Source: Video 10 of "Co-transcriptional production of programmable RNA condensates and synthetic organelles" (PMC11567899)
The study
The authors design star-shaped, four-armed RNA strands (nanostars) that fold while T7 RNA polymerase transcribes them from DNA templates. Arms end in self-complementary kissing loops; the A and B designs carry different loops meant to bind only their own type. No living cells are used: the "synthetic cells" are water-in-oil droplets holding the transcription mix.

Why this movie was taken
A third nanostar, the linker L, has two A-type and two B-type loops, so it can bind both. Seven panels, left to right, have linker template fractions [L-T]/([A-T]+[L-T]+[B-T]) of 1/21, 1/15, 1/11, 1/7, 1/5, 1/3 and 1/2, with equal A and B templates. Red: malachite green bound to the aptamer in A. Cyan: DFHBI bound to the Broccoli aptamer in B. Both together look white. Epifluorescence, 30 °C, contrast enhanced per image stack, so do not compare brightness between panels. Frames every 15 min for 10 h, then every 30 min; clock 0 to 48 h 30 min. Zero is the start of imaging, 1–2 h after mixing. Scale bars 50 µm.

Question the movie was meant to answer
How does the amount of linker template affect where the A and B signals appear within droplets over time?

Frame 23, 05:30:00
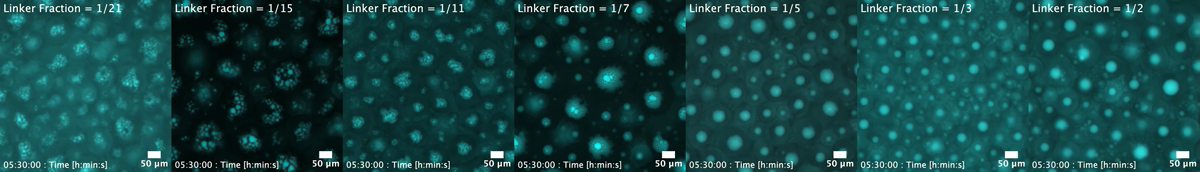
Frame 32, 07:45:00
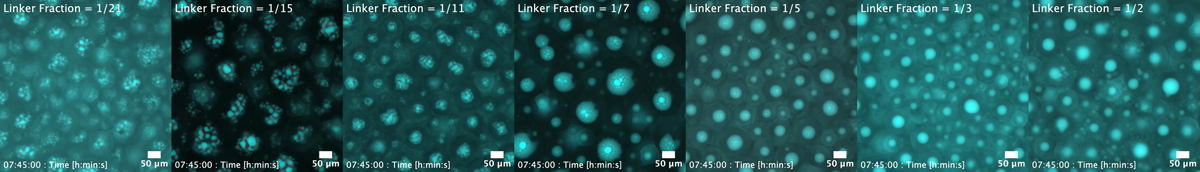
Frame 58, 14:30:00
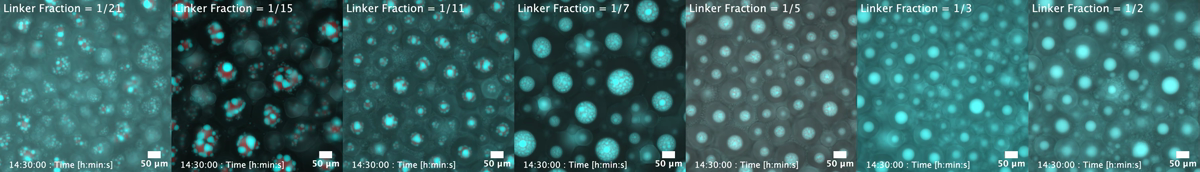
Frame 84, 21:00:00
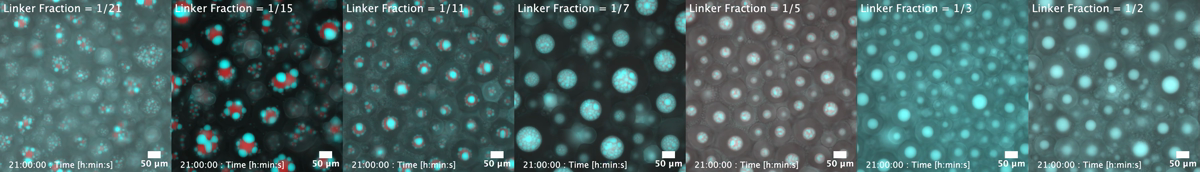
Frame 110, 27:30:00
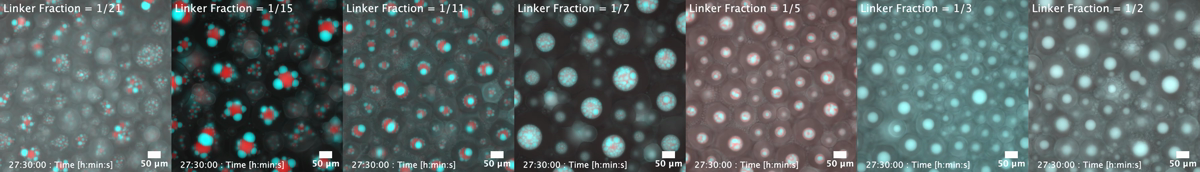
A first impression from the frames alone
An open, ring-like cluster collapses in about 1.5-3 h after many hours of slow change. Seen: the cluster keeps an open, ring-like plan from 01:15 to about 15:00 while its beads coarsen. Two central B blocks touch by 16:30. By 18:00 they form one oval, the gap has closed, A is much more continuous and the outline is compact. Inference: the linker-bridged cluster may carry load like a weak gel, so one B-B contact removes a strut and lets surface tension collapse the rest, as an avalanche rather than steady ripening. Only one clear case is in the close-up. A nearby A-B-A chain also reorients in this interval, so a mechanical disturbance is possible, although other neighbouring clusters keep their pose.

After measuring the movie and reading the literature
Large sticky RNA cluster slowly rounds up late
In one cluster of linked RNA droplets the outer size held for about ten hours while its beads merged and then tightened over about six hours, but the apparent sudden step came partly from one bead leaving focus, and no gel-like collapse is shown.

The tests that would decide the gel-collapse idea, 3D stacks through the event, faster imaging and a mechanical or linker perturbation, cannot be run on this film. The tests that could be run mostly go against it.

In these droplets a little linker RNA glues A-rich and B-rich condensates into clusters. The first reader saw the largest 1/15 cluster stay open for hours and then collapse in 1.5-3 h. For that one cluster a late tightening is real. Its outline stays near 580 px2 from 5 to 15 h. With a defocusing bead masked out it then falls 17% by 24:00. But it is not fast: from 16:30 to 18:00 the radius of gyration changes only 2%, and its 10-90% time is 6.1 h. After 10 h images are really 30 min apart and stored twice.

The sharp look of the step has a simple contributor. An upper B bead goes out of focus from 17:00 and returns by 21:30. Masking it halves the 17:00-17:30 drop, from 6% to 3%, and removes a later rebound. Nor is there a sudden contact: the neck between the two central B blocks fills gradually from 13:00 to 16:30.

The strut explanation is not supported. In this cluster about eight lobes were lost while the outline stayed flat, so a merger alone does not trigger collapse. Six of eight measured clusters tighten by more than 6% in 3 h, starting at 5.5 to 19 h, and the reported one ranks fifth of six. The panel does not shift.

Ordinary rounding is sufficient in order of magnitude. The paper's capillary values give about 1.5 h for the B pair and 4-5 h for the cluster, against about 2.8 h observed. This is inference from linker-free material. It does not explain the long flat outline, which I saw in two of eight clusters, one cropped and later re-expanding. Adhesion may cause that delay; it is untested. A dependence on cluster size failed at 1/15 and 1/21. Automated falls of 6-8% are also not secure alone, since 5 of 22 well-mixed condensates gave them.

The paper reports adhesion-arrested clusters, pictures a 1/15 cluster compacting between 4, 12 and 48 h, and shows another still open after 48 h. The nearest outside paper opened, PMC7875975, already describes breakage followed by slow mechanical relaxation. What is left is one measured time course and one weaker example.

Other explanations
1. Mainly tilt or defocus (about 12% as main cause; shown as a contributor to the 17:00-17:30 step). For: bead leaves and re-enters focus, rebound vanishes when it is masked. Against: the -17% fall survives masking and Rg rebounds only 1% by the end.
2. Gel-like strut failure or avalanche (about 8%). For: flat outline before the fall in 2 of 8 clusters; B pair completes shortly before shrinkage. Against: ~6 h duration, neck fills gradually, many earlier mergers without collapse, no mechanical test. Of the two clusters, the second is cropped by the frame label and re-expands 12.7% by the end.
3. Stage shift, refocus or panel-wide disturbance (about 3%). Against: shifts 0.3 px or less, asynchronous clusters.
4. Display scaling (about 2%). Against: local thresholds, steady B total; rising red does make A look more continuous.

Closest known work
Nearest opened: PMC11567899 (source): same system, adhesion-arrested coarsening, capillary relaxation times; no single-cluster compaction time course found.
PMC7875975 (Tateno and Tanaka 2021, opened by keyword): simulated networks in which stress concentrates on weak parts, these rupture, and slow mechanical relaxation controls coarsening. The general strut idea is therefore known; differs in being single-component, space-spanning, simulated.
PMC11289419 (opened by keyword): RNA nanostar condensates, one variant relaxing with tau = 172 min, eta/gamma 57.8 min/um, so hour-scale rounding is ordinary; no linked cluster in the passages read.
Abstract only: PMC8514506 (condensate fusion and shear relaxation), PMC10044877 (DNA droplet fusion and sticky ends).
Left as new: only the measured time course of one 1/15 cluster, flat outline during merging then ~6 h tightening, with a weaker second example.

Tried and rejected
Hull sigmoid fit failed. Global-threshold tracking was too noisy, replaced by local thresholds. Size-versus-time test inconsistent between panels, not claimed. Tracking floor: in the well-mixed 1/2 panel, where real collapse is not expected, 5 of 22 tracks still show Rg falls over 6% in 3 h, so single automated falls of 6-8% are not secure; the reported cluster was therefore checked by eye and by bead masking. Stage jump not found. Duplicate frames skipped. Video 7 cannot serve as a no-linker control because no clusters are bridged in the frames viewed. Tests that cannot be run: z-stacks through the event, minute-scale imaging, stiffness or linker perturbation.

